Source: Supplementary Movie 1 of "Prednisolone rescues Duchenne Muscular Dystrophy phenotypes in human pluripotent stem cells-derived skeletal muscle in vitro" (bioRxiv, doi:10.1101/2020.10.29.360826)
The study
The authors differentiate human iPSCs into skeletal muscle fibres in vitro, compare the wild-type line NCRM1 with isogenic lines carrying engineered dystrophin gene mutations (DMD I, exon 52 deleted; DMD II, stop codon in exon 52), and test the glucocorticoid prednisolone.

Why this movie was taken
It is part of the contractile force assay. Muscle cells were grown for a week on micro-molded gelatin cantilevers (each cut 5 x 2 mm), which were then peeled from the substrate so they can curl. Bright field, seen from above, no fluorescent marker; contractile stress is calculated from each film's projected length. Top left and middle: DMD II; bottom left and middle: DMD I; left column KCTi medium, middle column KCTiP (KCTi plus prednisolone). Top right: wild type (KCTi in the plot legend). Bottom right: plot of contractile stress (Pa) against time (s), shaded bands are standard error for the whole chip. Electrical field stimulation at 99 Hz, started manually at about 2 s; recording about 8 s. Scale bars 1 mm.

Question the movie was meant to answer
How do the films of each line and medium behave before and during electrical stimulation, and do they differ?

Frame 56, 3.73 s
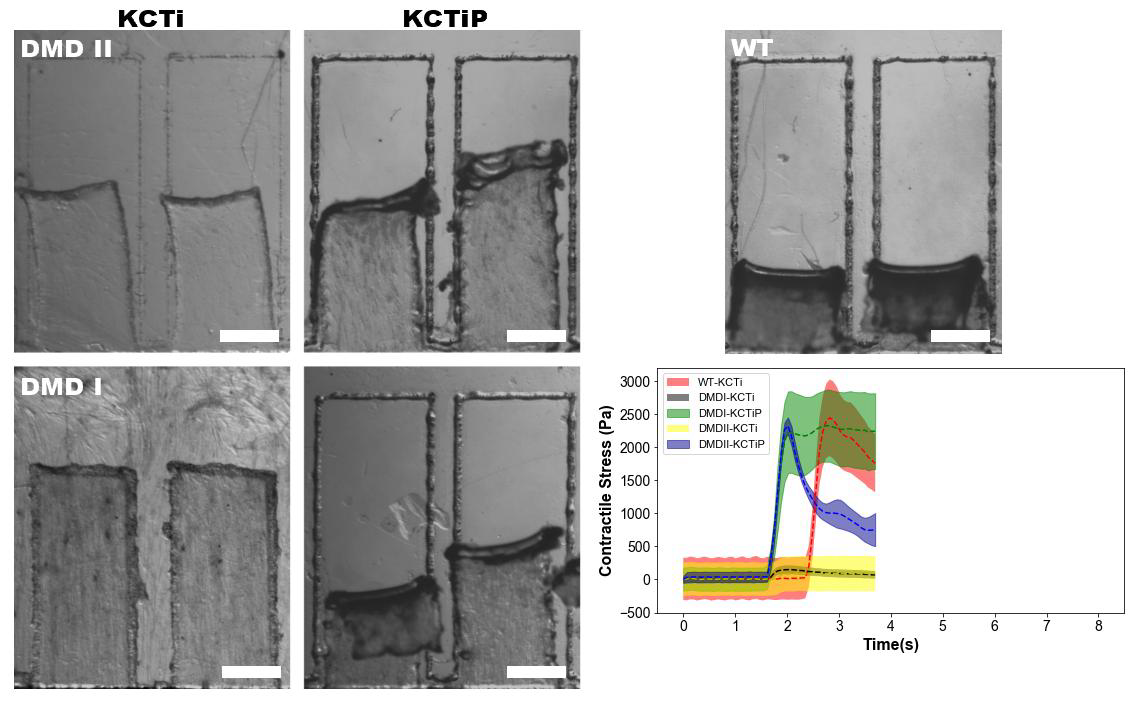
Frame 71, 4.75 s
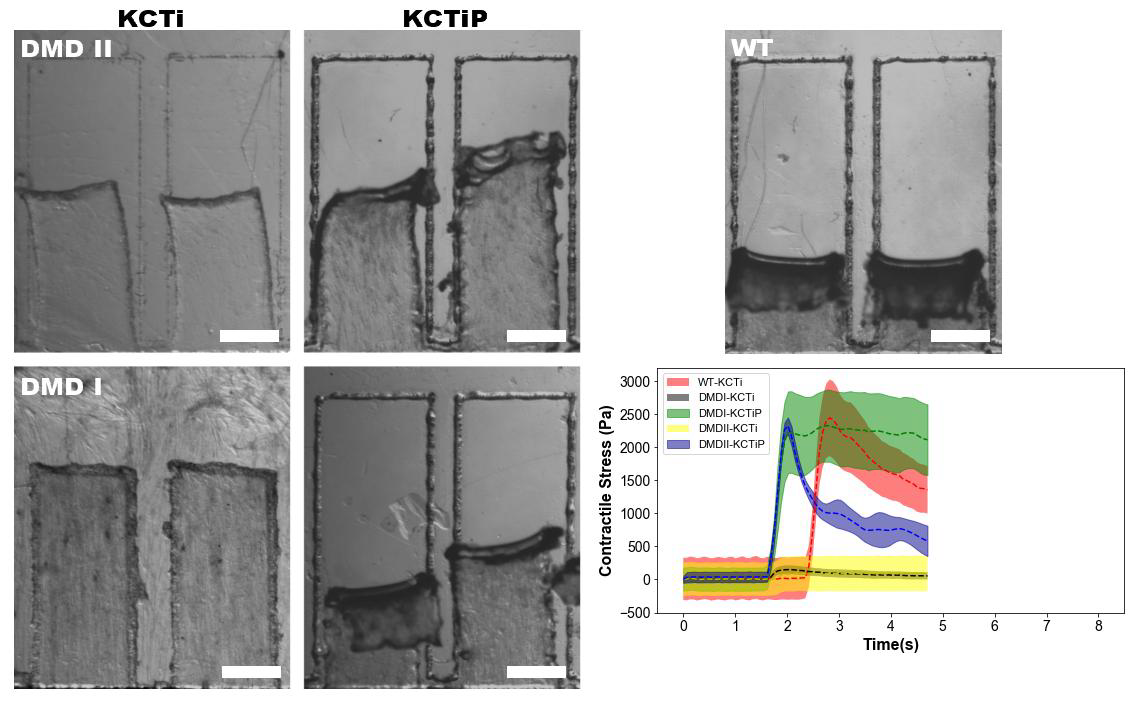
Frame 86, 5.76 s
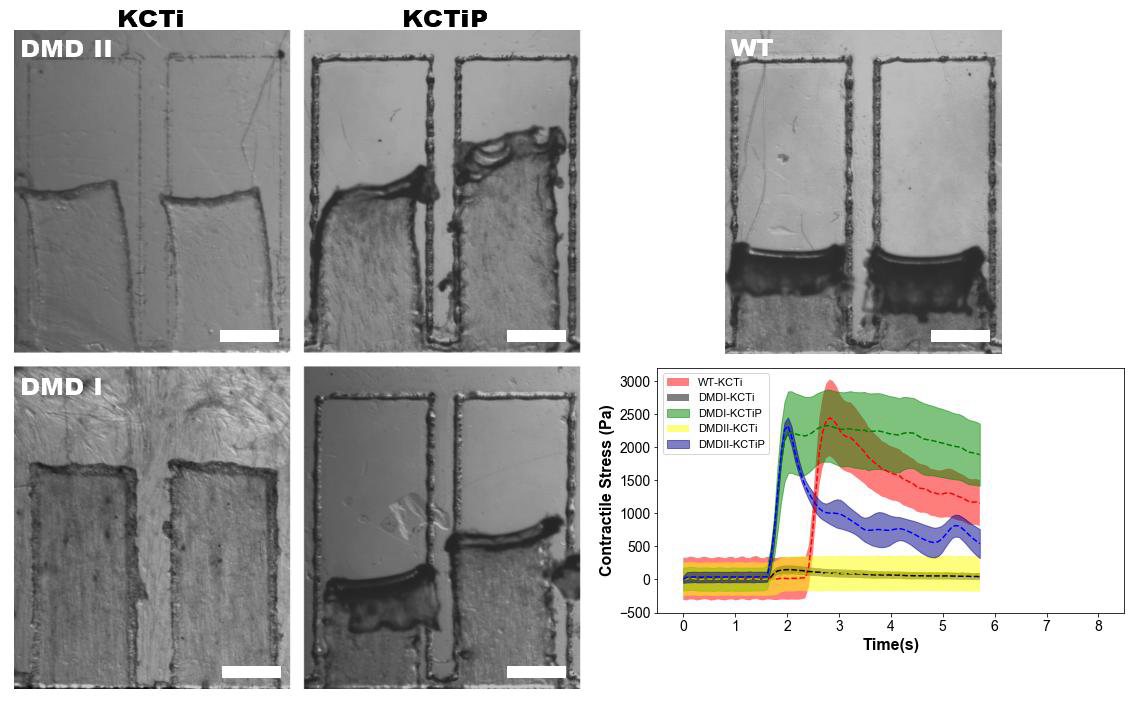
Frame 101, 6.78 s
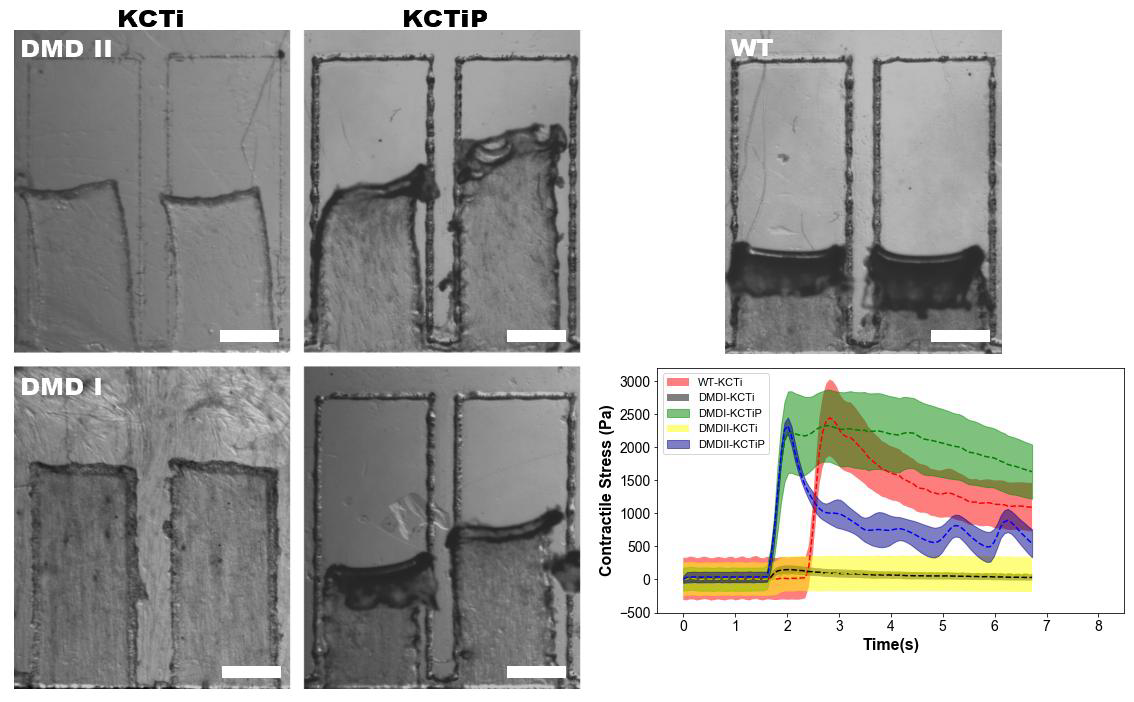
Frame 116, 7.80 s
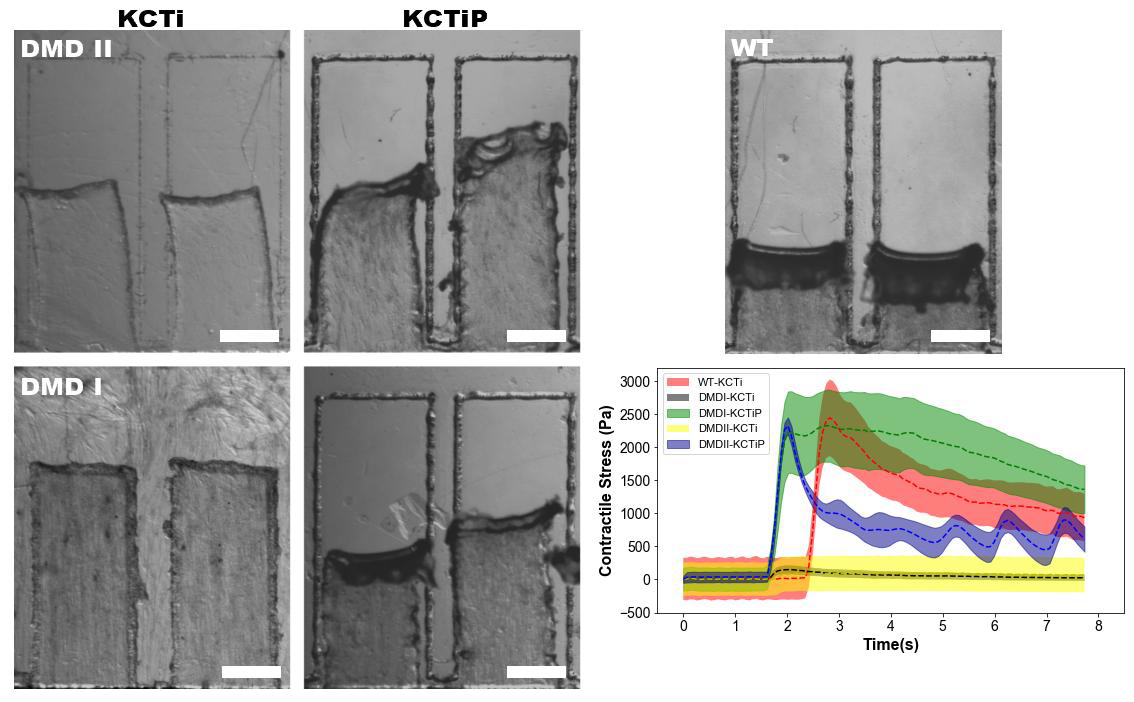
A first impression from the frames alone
Roughly 1 Hz re-contraction rhythm during fade, growing clearer in the group mean while it weakens in the films shown. Seen: after the first peak the mean stress falls as a series of shoulders (about 3.2 and 4.2 s) and then distinct bursts (about 5.3, 6.25 and 7.35 s). The spacing stays close to 1 s, the troughs sink slightly and the late crests do not shrink. The films shown re-contract too, but their pulls get small, and the right one hardly moves by the end. No film beat at rest. Established: gelatin recoil and calcium reuptake should be monotonic, and pulses at 99 Hz contain no 1 Hz component. Inference: fibres may cycle between depolarization block or calcium-store depletion and recovery, or a spontaneous oscillator may have been unmasked by the train. A mean oscillation that grows implies that films become more synchronous or that individual bursts get larger.

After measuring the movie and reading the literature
Stimulated muscle films re-tighten instead of fading smoothly
During continuous 99-per-second stimulation, 10 of the 19 lab-grown human muscle films shown re-tightened at least twice while fading, roughly once a second but mostly irregularly and usually out of step with their neighbours, and this was not limited to dystrophic or prednisolone-treated muscle.

First, what could not be tested: no calcium, voltage, pulse log, cell-free strip or unshown film was available, so the cause is open. And one test came out against a strict rhythm: random walks passed through the same filter give spacings of 0.7-1.1 s, and most single films are no more periodic than those.

What is seen is still unexpected for a 99 Hz tetanus, which should fuse and fade smoothly. Counting raw, undetrended reversals of at least 1 px after 3 s, 10 of 19 films in two movies re-contract two or more times: both treated DMD II films, one of two treated DMD I, one of two wild-type (weakly), three of three treated patient, two of three corrected and one of three untreated patient films; none of the four untreated isogenic DMD films does. Resting tip noise is below 0.25 px and fixed outlines show no event. One film, DMD I treated right, is clock-like at 0.88 s.

The first reader's observation is right. The DMD II treated mean crests at 5.26, 6.24 and 7.36 s without shrinking while troughs sink from 561 to 458 Pa. The shown films' pulls become smaller after the first two, though the left film's last two (4.7, 4.5 px) exceed its middle ones.

Its reading needs narrowing. The late bursts are not those of the shown films, whose average correlates with the plotted mean at -0.04, then -0.32. Chips are drawn with four cantilevers. If four were averaged, two unseen films swinging between about 160-210 and 780-1025 Pa reproduce the mean and also the error band (r = 0.93). Growing synchrony of many films is therefore unlikely; this is inference from an approximate stress conversion. Nor is the behaviour special to this group.

Timing is local. A pulsing film sits beside one without pulses on the same DMD I chip (r = 0.02), and the wild-type pair is opposed (-0.53, shift p = 0.014). Other antiphase pairs are only suggestive (p 0.054-0.85), and the DMD II pair is in step (+0.87). A shared stimulator, bath or camera cannot explain the smooth neighbour.

Pulses of 10 ms at 99 Hz make current almost continuous, so cycles of excitation failure and recovery are plausible, as are autonomous beating, sarcomere instability or irregular asynchronous fade.

The paper plots the bursts in its movie but does not discuss them; Fig. 4 averages are nearly smooth. Nearest opened work is spontaneously contracting stem-cell muscle; what remains new is re-contraction inside a tetanus. Decisive: single-film traces with calcium imaging, shorter pulses, cell-free strips, 30 s recordings.

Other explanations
1) Irregular, asynchronous fade with chance spacing rather than an oscillator: not excluded, and favoured for most single films by the surrogate test. About 65-70% for the typical film; it still needs active re-contraction.
2) Stimulator pulsing, bath motion, chip shake: against, smooth and pulsing films share one chip and frame, outlines are still, weak films are flat. The in-step DMD II pair alone would fit it. About 4%.
3) Camera aliasing: Methods say 30 fps, clip about 14.75 fps; 99 Hz would alias to about 4-5 or 9 Hz. A 14 fps original would give about 1 Hz, but a neighbour in the same frame is smooth. About 1%.
4) Tracking error: raw pulls are visible in kymographs of shown films; the unshown films in the plot cannot be checked, about 8% for the late bursts.
5) Passive film mechanics (friction, folding, snap): could shape single events, especially in curled films; no cell-free control. About 8%.
6) Autonomous myotube beating or SPOC-like sarcomere instability: possible, about 30% as mechanism; absence at rest was tested for only about 1.6-2.4 s.
7) Dystrophin or prednisolone specificity: not supported, since corrected and untreated films also do it; but all 5 treated-DMD/UNC films with pulses are larger responders and n is too small to compare rates.
8) Growing synchrony: not supported; two of about four films oppose the mean.

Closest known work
Nearest: PMC5760720 (opened passages), hPSC-derived muscle that contracts spontaneously and gives tetanic force and spontaneous calcium transients. Same: iPSC-type muscle with contractions not set by the stimulus. Differs: passages read do not describe re-contraction during a tetanus. New here: re-contraction within a 99 Hz train, film by film.
PMC7532212 (opened passages): spontaneous oscillatory contraction of glycerinated skeletal myofibrils at fixed intermediate activation. Same: contraction cycles without cyclic drive. Differs: skinned fibrils, regular, no train.
PMC2883552 (opened passages): rat myotubes on cantilevers; fused tetanus at 10 Hz or more; veratridine gives asynchronous tetanic contraction then loss. Differs: drug, no repeated re-contraction described.
PMC7712960 (opened passages): spontaneous and paced iPSC myotubes, low frequency.
PMC9126583 (opened passages): review of force assays; fused tetanus as maximal force.
PMC8615222 (abstract only): store-operated calcium entry in DMD iPSC myotubes; a lead only.

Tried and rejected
Rejected: specificity to prednisolone-treated DMD II; common drive or shake; aliasing; one hidden third film (negative stress, poor SE level); geometry hiding growing bursts in shown films (curvature-converted late pulls stay about 50-110 Pa).
Narrowed after checking: my first count used a 2 s detrending window, which creates about 1 s spacing in random walks; the surrogate test removed the claim of a general 1 Hz rhythm, and the filter-free count cut 11 films to 10 of 19, with WT left dropping to one event of at least 1 px and WT right only 1.0-1.2 px.
Technique: template tracking fails through the initial snap, so only data after about 2.5-3 s are used. Not possible here: cell-free strip, calcium or voltage, logged pulses, unshown films, recording beyond 8 s.

